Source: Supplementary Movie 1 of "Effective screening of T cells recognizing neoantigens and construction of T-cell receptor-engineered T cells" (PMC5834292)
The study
The authors prime CD8+ T cells from healthy donors against mutant tumour peptides (neoantigens), sequence their T-cell receptors (TCRs), put these TCRs into other donor T cells with a retroviral vector, and test what the engineered cells recognise.

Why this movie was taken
To follow engineered T cells and cancer cells together over time. Targets are HLA-A*24:02-positive TE-11 human oesophageal cancer cells, pre-treated with IFN-γ, here (if Movie 1) loaded with the mutant DPY19L4 L143F peptide. They were labelled with Calcein AM (green; a live-cell dye retained by cells with intact membranes). T cells carrying the DPY19L4 L143F TCR, pre-treated with IL-2 and with no dye described, were added at 20 per target (4 × 10^5 to 2 × 10^4). Single panel: green fluorescence over a grey transmitted-light image, EVOS FL Auto 2 automated imaging system. 122 frames; interval, total duration and scale not given.

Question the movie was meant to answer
What happens to the labelled target cells over time when cultured with these T cells?

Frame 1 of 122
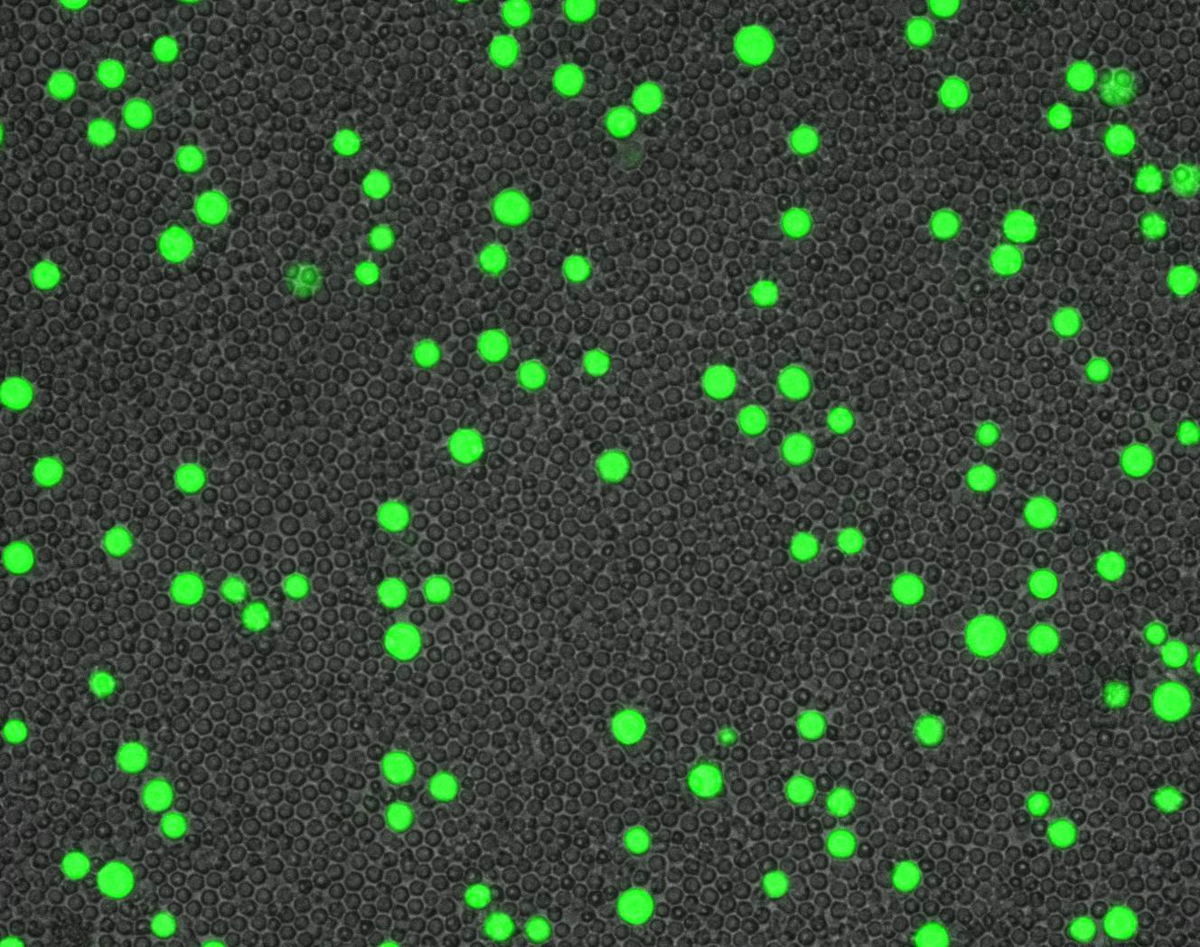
This is a killing assay that pits CD8+ T cells carrying one introduced TCR against oesophageal cancer cells. The TE-11 cells display peptides on HLA-A*24:02. IFN-γ generally raises class I HLA, and if this is Movie 1, the added mutant DPY19L4 peptide occupies some of those molecules. A T cell whose TCR binds that complex would normally form a synapse and release perforin and granzymes, permeabilising the target's membrane and triggering apoptosis. Calcein reports this indirectly: live-cell esterases convert Calcein AM to a fluorescent form that an intact membrane retains, so a target that loses integrity should dim.

At the start, nearly all the targets are intact, filled evenly and brightly with calcein. They are round and mostly separate, as expected of cells detached for labelling and not yet spread. The smaller unlabelled cells, presumably the T cells, pack the floor around them, so each target already touches several. Contact is therefore not limiting; what remains to be tested is whether the TCR recognises its ligand and triggers killing. The T cells are still round and evenly spread, with no obvious clustering on targets. A few targets are dim and mottled; they may have been damaged already, or may be partly out of focus among overlapping T cells.

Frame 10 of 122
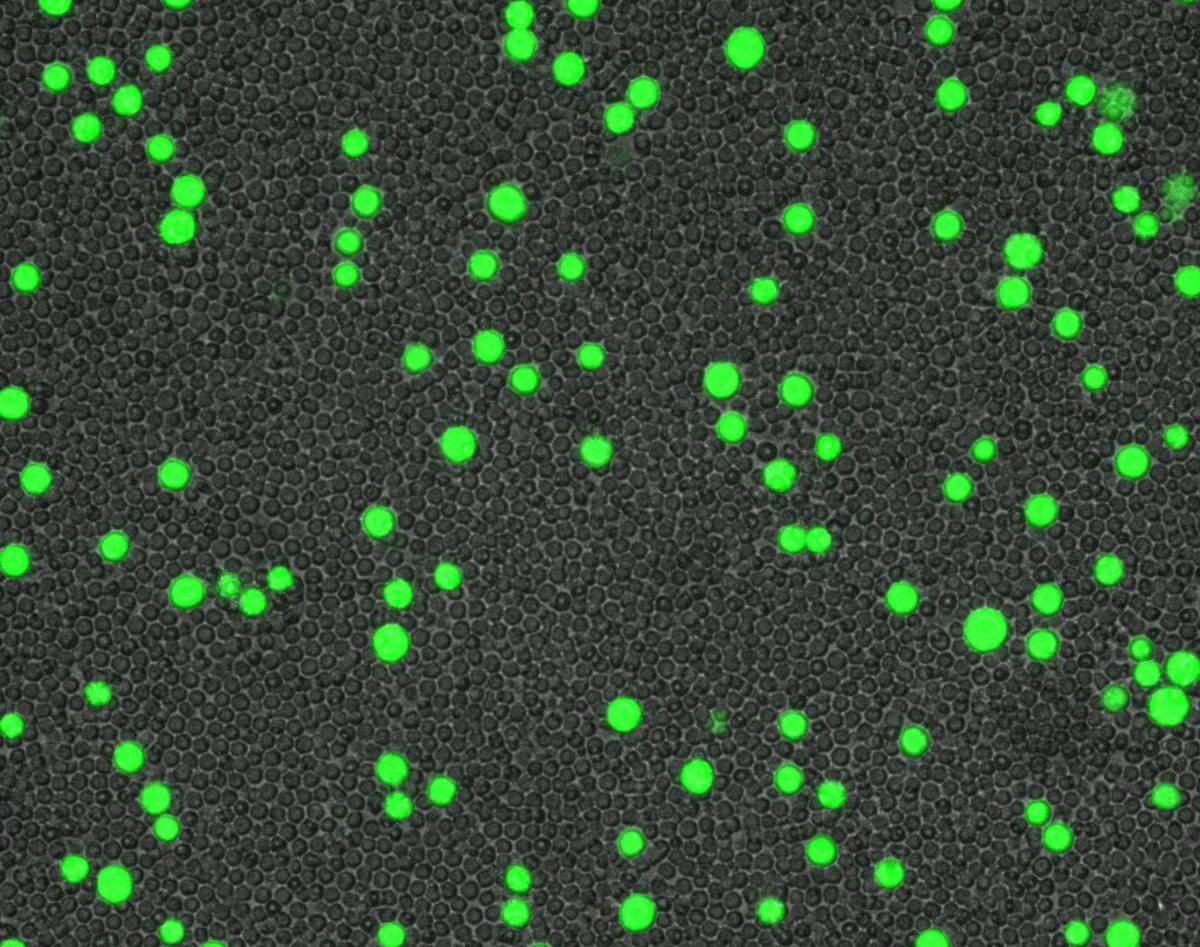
The TE-11 population is still overwhelmingly intact, with only a few targets losing membrane integrity so far. The dim, mottled target in the upper left fades stepwise until almost no calcein remains, which favours leakage from a damaged cell over the focus explanation offered earlier. The two dim targets near the upper right edge become more diffuse, and a small target in the lower half also dims. One member of a short row of targets at left, bright at the start, is now mottled, so loss is no longer confined to cells that began dim.

These could be the first perforin-mediated kills, but handling damage or spontaneous dye leakage would look similar, and no delivery of a lytic hit is resolved.

The targets stay round yet shift in different directions, some meeting as pairs. Probably motile T cells are jostling them. The T cells remain a fairly even carpet without clear clusters, so widespread activation is not yet evident.

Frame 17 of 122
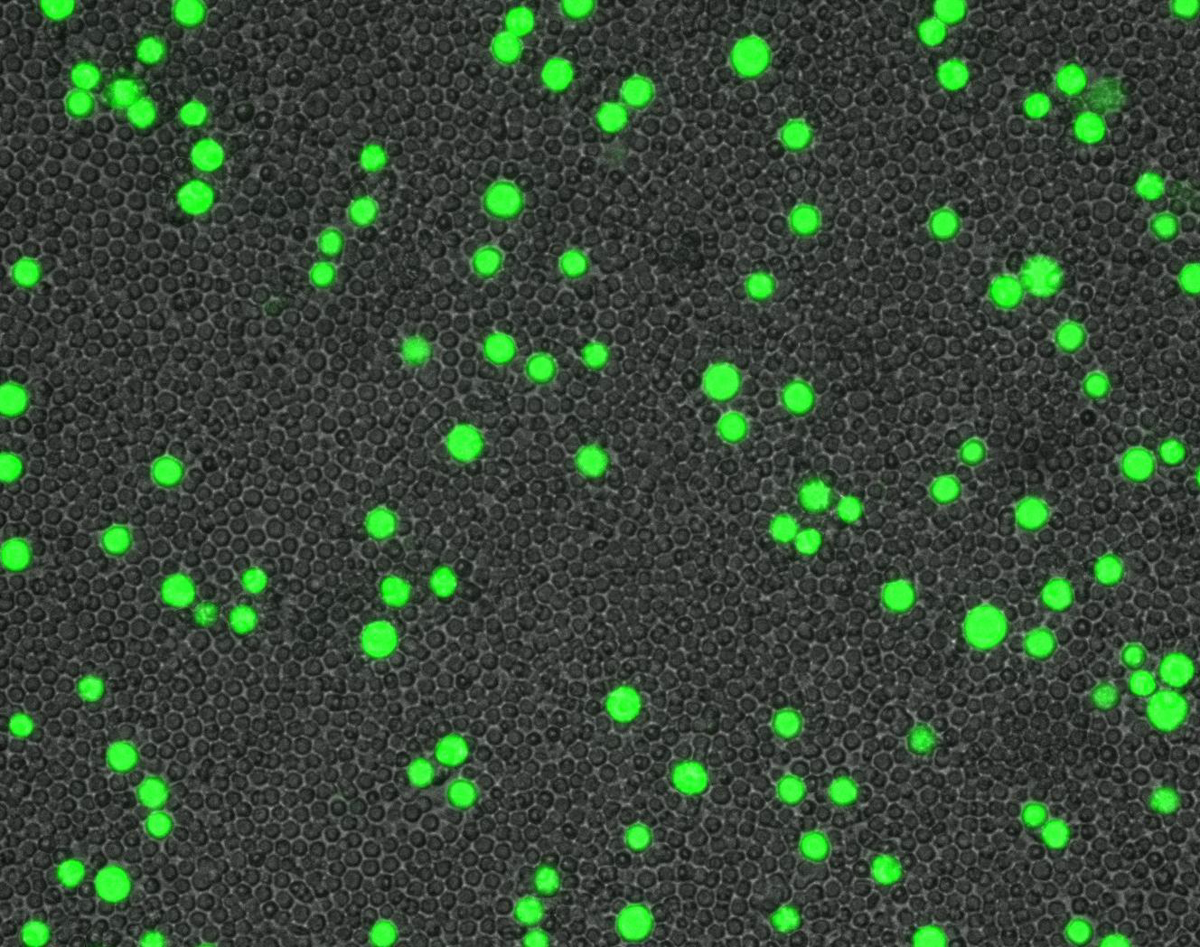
TE-11 targets are still being lost one at a time, and most keep intact, calcein-retaining membranes. Targets that were already failing continue to empty: the small one in the lower half has vanished, one of the upper-right pair is almost gone and the other is fainter. A previously bright cell in the lower right has dimmed, the clearest new candidate for leakage. Such scattered timing would fit independent lytic hits, but it would also fit handling damage.

The large target in the upper right has become mottled and scalloped while still bright. It had first widened by about a fifth while its outline was smooth, and a large target near the centre is widening in the same way, so swelling or flattening may precede surface damage. T cells pressing against or overlapping the scalloped cell, or early blebbing, could explain its new outline. Another target near the centre became mottled and then evenly bright again, so mottling alone, which I earlier counted as loss, is not reliable evidence of death; sustained dimming is.

Targets have gathered into a loose group of four right of centre, probably pushed by motile T cells. The T-cell carpet shows no obvious activation clusters.

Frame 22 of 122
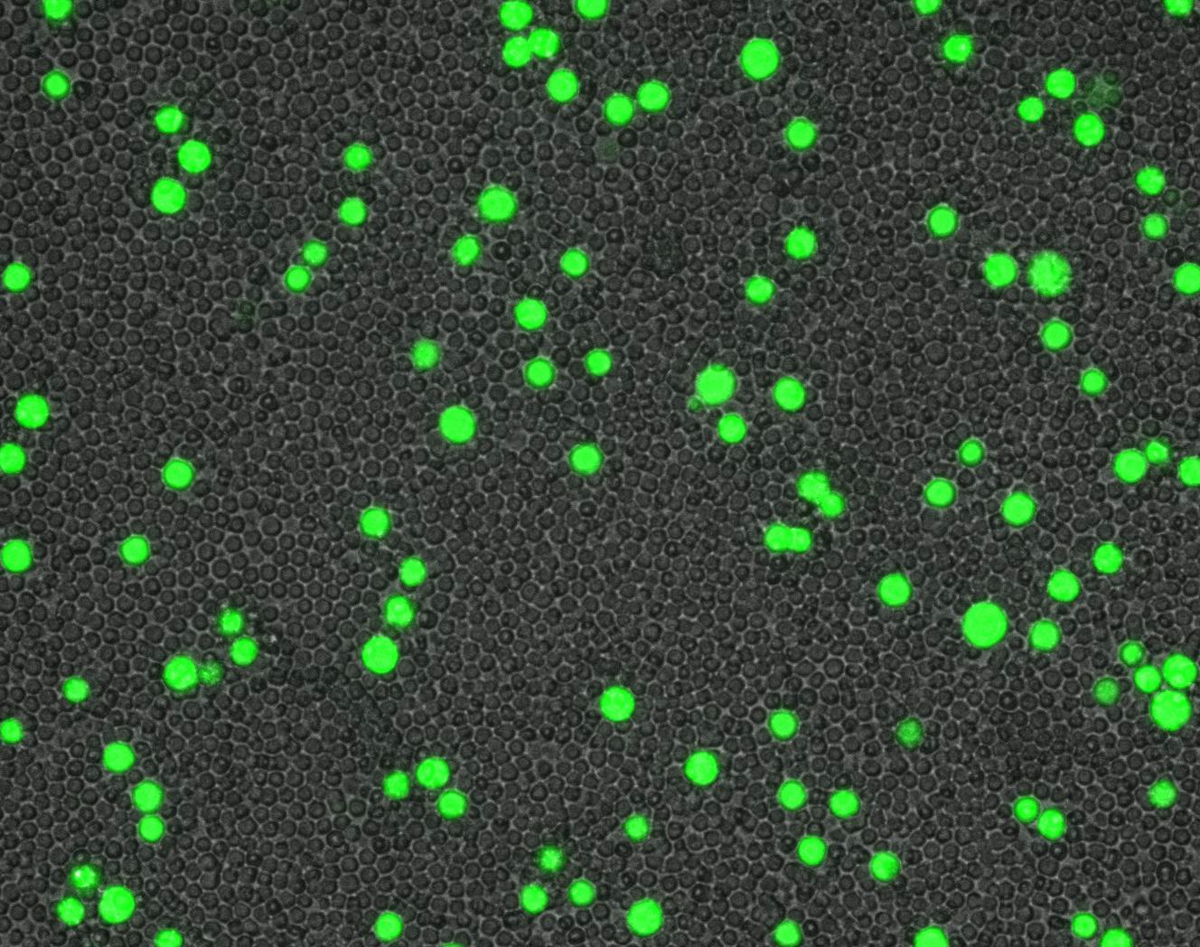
TE-11 killing, if that is what this is, remains sparse and asynchronous: most targets still retain calcein. The dim target in the lower right and the small one near the right-hand cluster fade further, while the upper-right ghost is nearly empty. This sustained loss supports membrane failure in those cells, but does not identify T cells as its cause.

Several other targets change outline while staying bright. The scalloped upper-right cell persists, and one target in the lower-left group becomes irregular. The large central target now covers almost half as much area again as at the start and has a small calcein-bearing protrusion, while most bright neighbours keep their size. It is probably swelling or flattening, and the protrusion could be an early bleb, though overlying T cells could also reshape it. A target left of centre roughens, then largely evens out again without losing dye.

The thinning in the upper left is not killing: those bright targets move out of the field together, while the group below shifts downward and targets between them barely move. Such shared but local movement suggests that shifting patches of the packed T-cell layer carry small groups of targets, rather than fluid flow across the field. Clear activation clusters remain absent.

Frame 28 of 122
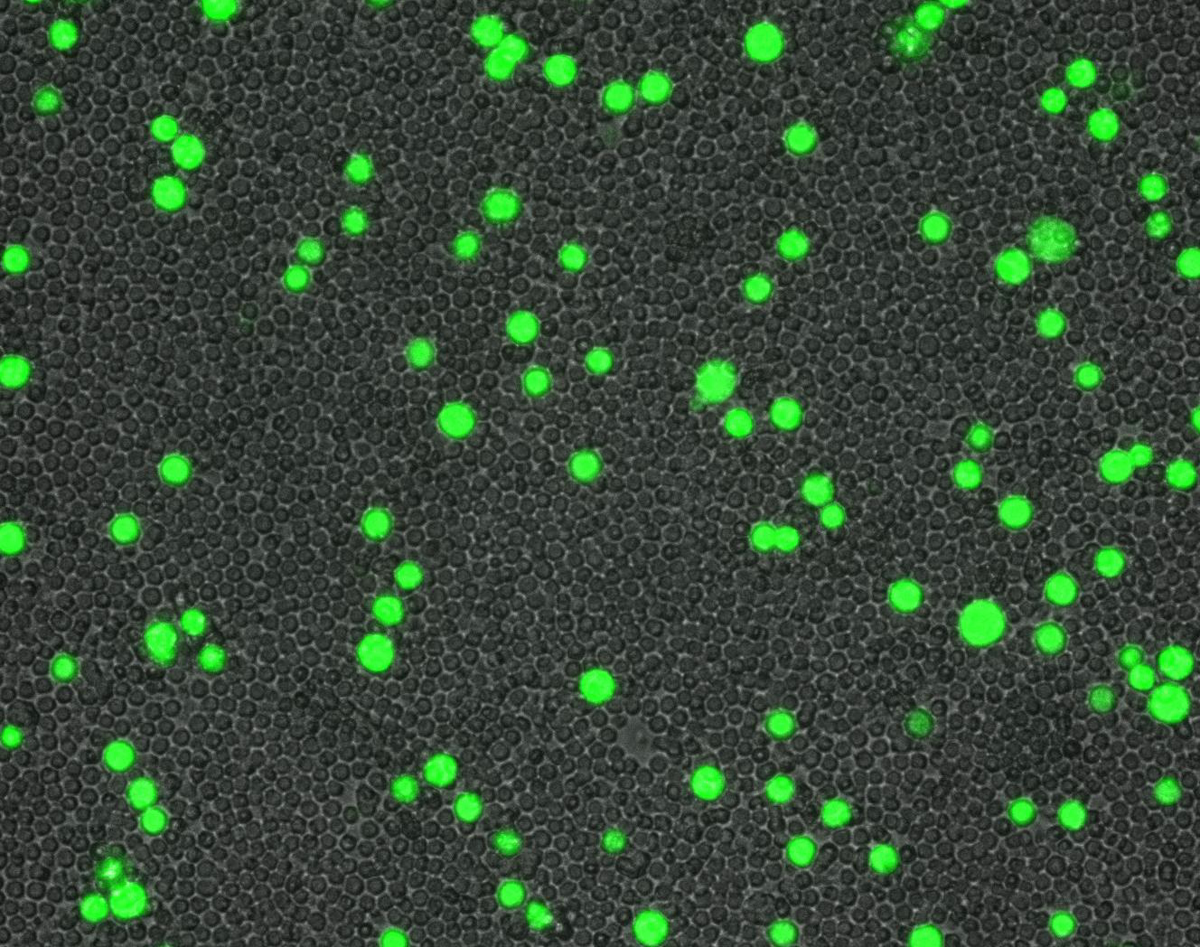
TE-11 targets keep losing membrane integrity at about the same slow rate, and most still hold calcein. The scalloped upper-right cell stays bright through most of this interval, then becomes dim and granular while its neighbour remains bright. Its earlier widening and roughening therefore probably marked damage, such as swelling, blebbing or T-cell attack, rather than harmless overlap. A bright target near the top edge looks fragmented in the last frame only, when its brightness has fallen just slightly, so defocus or overlap fits as well as permeabilisation. The small dim cell in the lower-left group slides against its large neighbour and is hidden there, so its disappearance need not be complete emptying; a mottled target below that group does lose signal.

The large central target now has the same scalloped outline and has widened by more than half without losing calcein, making it a candidate for the next loss. Small bare patches appear in the T-cell carpet, the clearest below centre, perhaps because T cells are starting to pull together. No distinct clusters have formed, and without the no-peptide comparison, killing through the introduced TCR remains an inference.

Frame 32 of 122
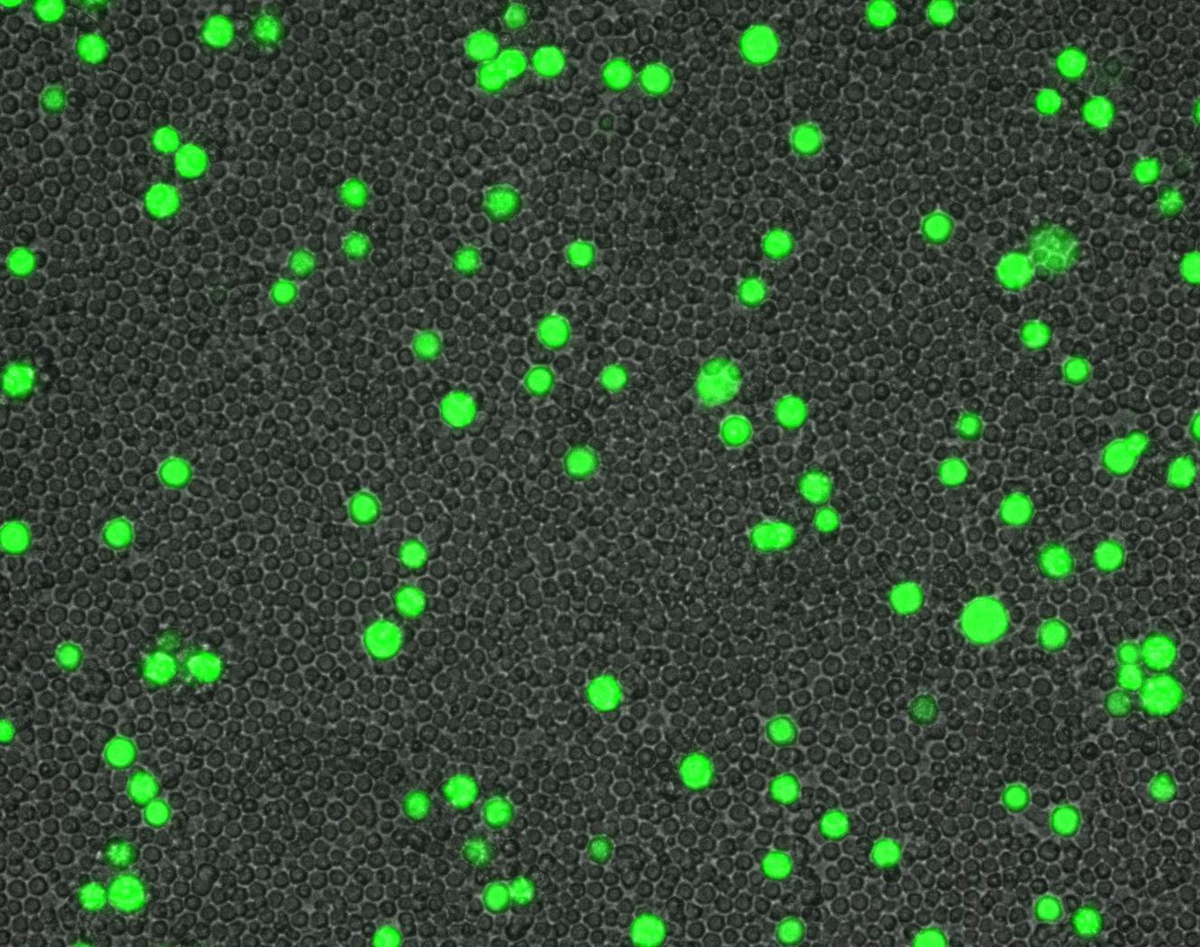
Membrane failure is still piecemeal, but the damage now looks more closely tied to T-cell contact. The upper-right TE-11 cell keeps dimming, and its remaining calcein forms a honeycomb with dark gaps about the size of T cells. The large central target now has similar indentations in its upper side and goes on widening, but it has not yet lost measurable calcein; the signal is clipped at its brightest, so a small early leak could be hidden. T cells are probably pressing into or lying across both cells; leakage alone would not be expected to leave such gaps, but the view cannot show a lytic synapse.

The lower-left group changes fastest, mostly by rearranging. Its large member looks granular for one or two frames while it overlaps the dim cell, then emerges round and bright. Two small bright cells overlap beside it, and the faint ghost is most likely the dim cell, which was already failing. The brief roughening was therefore overlap or defocus rather than permeabilisation. Two small targets below centre also dim.

Most targets remain intact. The bare patch below centre has closed, so it reflected shifting of the T-cell carpet rather than the onset of clustering.

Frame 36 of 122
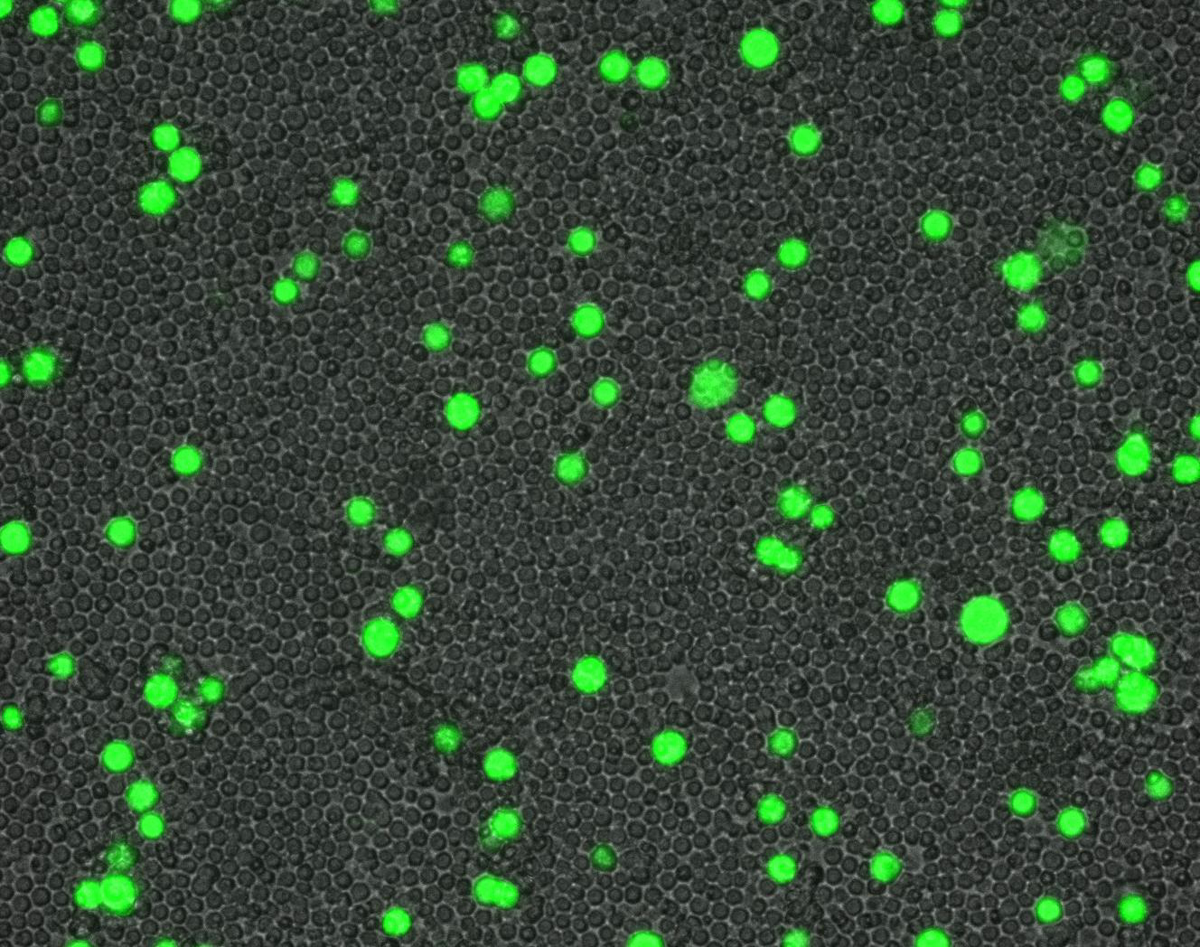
Several TE-11 cells are progressing from surface damage to loss of membrane integrity, at different speeds. The honeycombed upper-right cell fades steadily to a ghost, while its bright neighbour begins to roughen. The large central target becomes granular across its whole face, yet its wider outline still holds about the same total calcein. It is therefore probably damaged and spreading or swelling without being fully permeable.

In the lower-left group, the second bright body proves to be two overlapping small cells. They slide apart, one round and bright and the other mottled, while the older ghost stays beside the large bright member. This is separation of whole cells rather than apoptotic fragmentation, though the mottled one may be newly damaged. Smaller targets left of centre and in the lower half also dim, and one ghost below centre almost disappears beside a bright cell.

Most targets remain intact. The double-lobed target right of centre was two touching cells: they separate, then meet again.

A bare patch reopens below centre, and the T-cell layer darkens and becomes less regular in places to its left. This could be early bunching or stacking after activation, but shifting of the carpet or local focus could look the same.

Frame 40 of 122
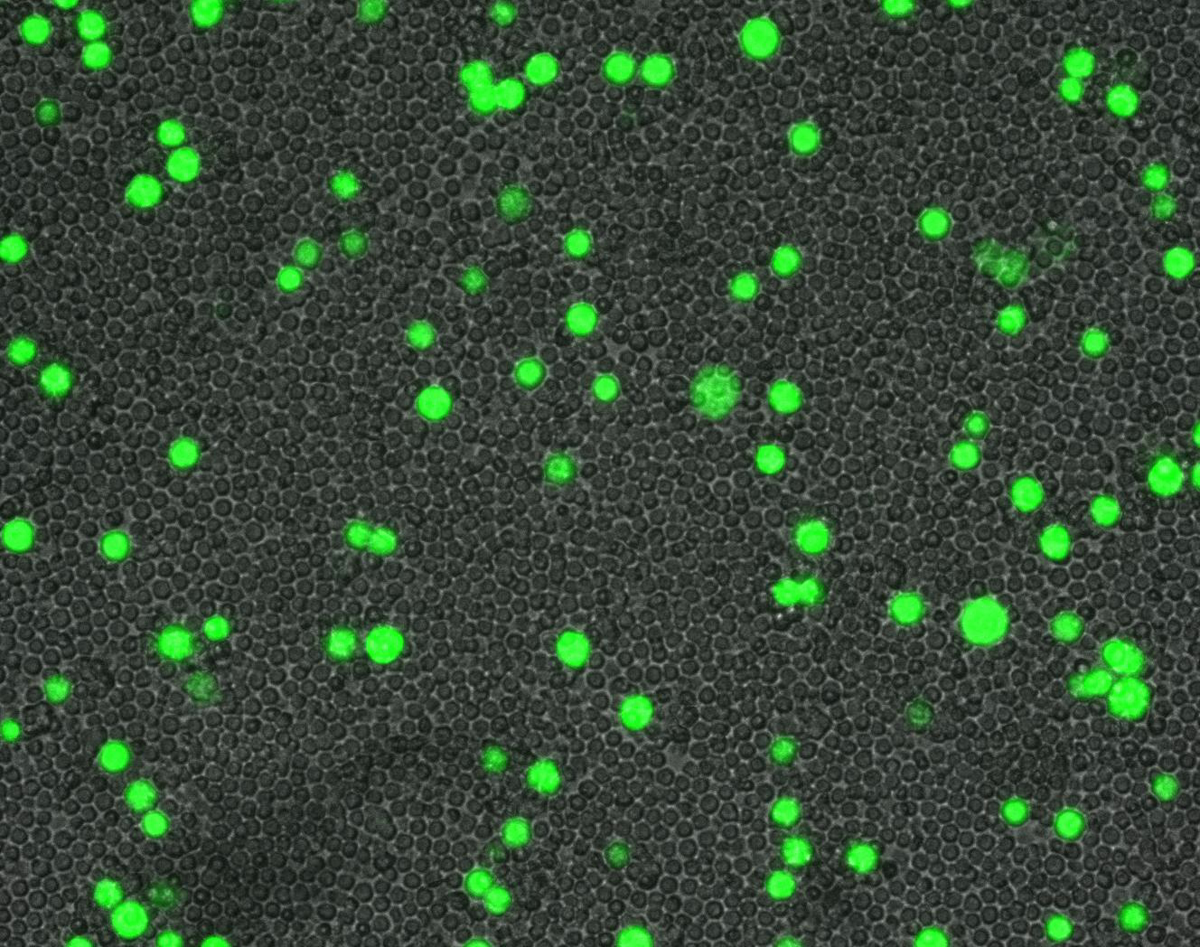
TE-11 cells keep losing membrane integrity, and roughening followed by calcein loss is now a repeated sequence. The bright neighbour of the upper-right ghost, just beginning to roughen before, breaks into dim, granular patches within about four frames, while the older ghost almost empties. This probably reflects T-cell attack with blebbing, then permeabilisation; losses in adjacent cells could mean locally engaged killers, but two cases may be chance. The large central target instead becomes more clearly honeycombed while keeping nearly all its calcein, spread over a still wider area, so damage need not lead quickly to full leakage.

In the lower-left group, the mottled small cell dims to a ghost over the last few frames, while its small neighbour and the large member stay round and bright. A target just left of centre dims steadily, and the granular one near the lower-left edge nearly empties.

Most targets survive. The darker area over the T-cell carpet at lower left widens into a smooth band, which could be T cells piling up but could equally be shadow from something out of focus; discrete clusters are still absent.

